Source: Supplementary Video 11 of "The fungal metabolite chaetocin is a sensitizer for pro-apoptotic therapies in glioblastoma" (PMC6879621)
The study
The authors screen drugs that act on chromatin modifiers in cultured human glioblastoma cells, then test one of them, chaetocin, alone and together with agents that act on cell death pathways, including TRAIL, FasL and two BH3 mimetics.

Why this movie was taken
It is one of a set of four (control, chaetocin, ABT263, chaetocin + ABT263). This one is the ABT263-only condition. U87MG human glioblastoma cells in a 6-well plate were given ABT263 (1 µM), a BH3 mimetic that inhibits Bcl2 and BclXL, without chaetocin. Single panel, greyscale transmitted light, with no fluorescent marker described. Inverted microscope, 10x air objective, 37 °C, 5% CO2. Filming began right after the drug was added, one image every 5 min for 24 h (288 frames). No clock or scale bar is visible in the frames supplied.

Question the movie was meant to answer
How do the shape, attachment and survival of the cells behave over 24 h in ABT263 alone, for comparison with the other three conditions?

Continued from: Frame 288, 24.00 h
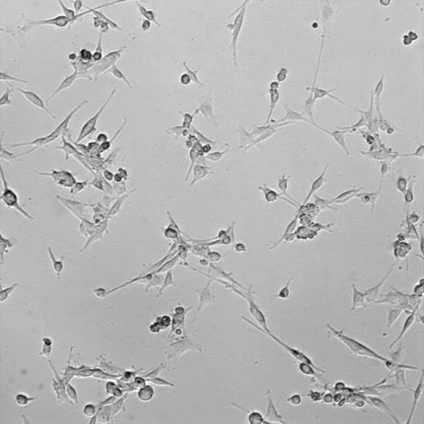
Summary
U87MG cells grip the dish through integrin adhesions, pull with actomyosin and form shifting networks, while anti-apoptotic Bcl2-family proteins keep their mitochondria intact. ABT263 blocks Bcl2 and BclXL but spares Mcl1. In the first hour more round cells spread than rounded up. From about 3 h, strands kept parting and rejoining, and many rounded cells regripped without dividing. Mitosis continued throughout: pairs appeared by 4.26, 4.68, 5.27, 7.11, 8.61, 9.95, 11.71, 12.46, 14.47, 18.23, 21.91 and 23.58 h, and several flattened afterwards.

Death-like events were scattered. A small cell near the top left fragmented by about 3.4 h, and a granular cell broke up by 13.21 h. The dark spindle above the lower-left chain collapsed with its companion by 14.72 h, opened into rounded fragments after 17.90 h and had not respread by 24 h. The dark, long-tailed cell at upper left collapsed within about five minutes at 15.97 h, stayed a dark sphere and broke apart by 23.25 h; linked spindles at lower left collapsed at 21.91 h. No collective detachment followed. Cells looked more gathered into clumps and cords by the end, with living spindles between them. Mcl1, a known resistance factor for ABT263 in other cancer cells (PMC4669759), is a plausible explanation, but was not tested.

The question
In ABT263 alone, most cells stayed attached, changed shape continually and could still divide over 24 h; losses were individual and asynchronous. The 0.00, 13.21 and 24.00 h frames show attached spindles throughout. The 8.61 and 23.58 h frames show division late into exposure, and the 18.73 h frame shows the clearest fragment cluster.

The movie answers clearly for overall shape and attachment, but only partly for survival. Compact round bodies averaged about 19 per frame in the first 4 h and 12 in the last 4 h. By the same count, the control movie went from about 10 to 7, chaetocin alone from 17 to 12, and the combination rose from 11 to 20-28. So ABT263 alone did not produce the rise in rounding seen with both drugs. These are single fields that start at different densities, and roundness includes mitosis. Clumps hide cell fates, cells cross the field edge and no death marker was used, so whether the scattered deaths exceed background remains open.

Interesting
Rounding often reversed without division, as in the lower-centre cell that regripped by 1.42 h, and lobing could reverse too: the divided cell in the lower-left chain blebbed into beads at 12.63 h and an attached cell lay there by 12.88 h. This probably reflects a shifting balance between contractility and adhesion, so round or lumpy shape overestimates death. I am fairly sure of the reversals, less of the cause. ROCK inhibition with live adhesion and caspase reporters could test it.

Death struck single cells while neighbours divided. Cells may differ in Mcl1 or BH3-only protein levels, or this may be ordinary background death. I am moderately sure of the pattern, not of its link to the drug. Tracking control cells, an Mcl1 reporter, BH3 profiling and an added Mcl1 inhibitor would help.

Living cells met dying material: a spindle from the lower-right cluster reached a condensed, fragmented cell near the bottom by about 21.8 h and held it at its tip, and at 24.00 h the older fragments lie against a spread cell. I am fairly sure of the first contact, but engulfment is only a guess. pH-sensitive labelling of dying cells and confocal imaging would distinguish them.

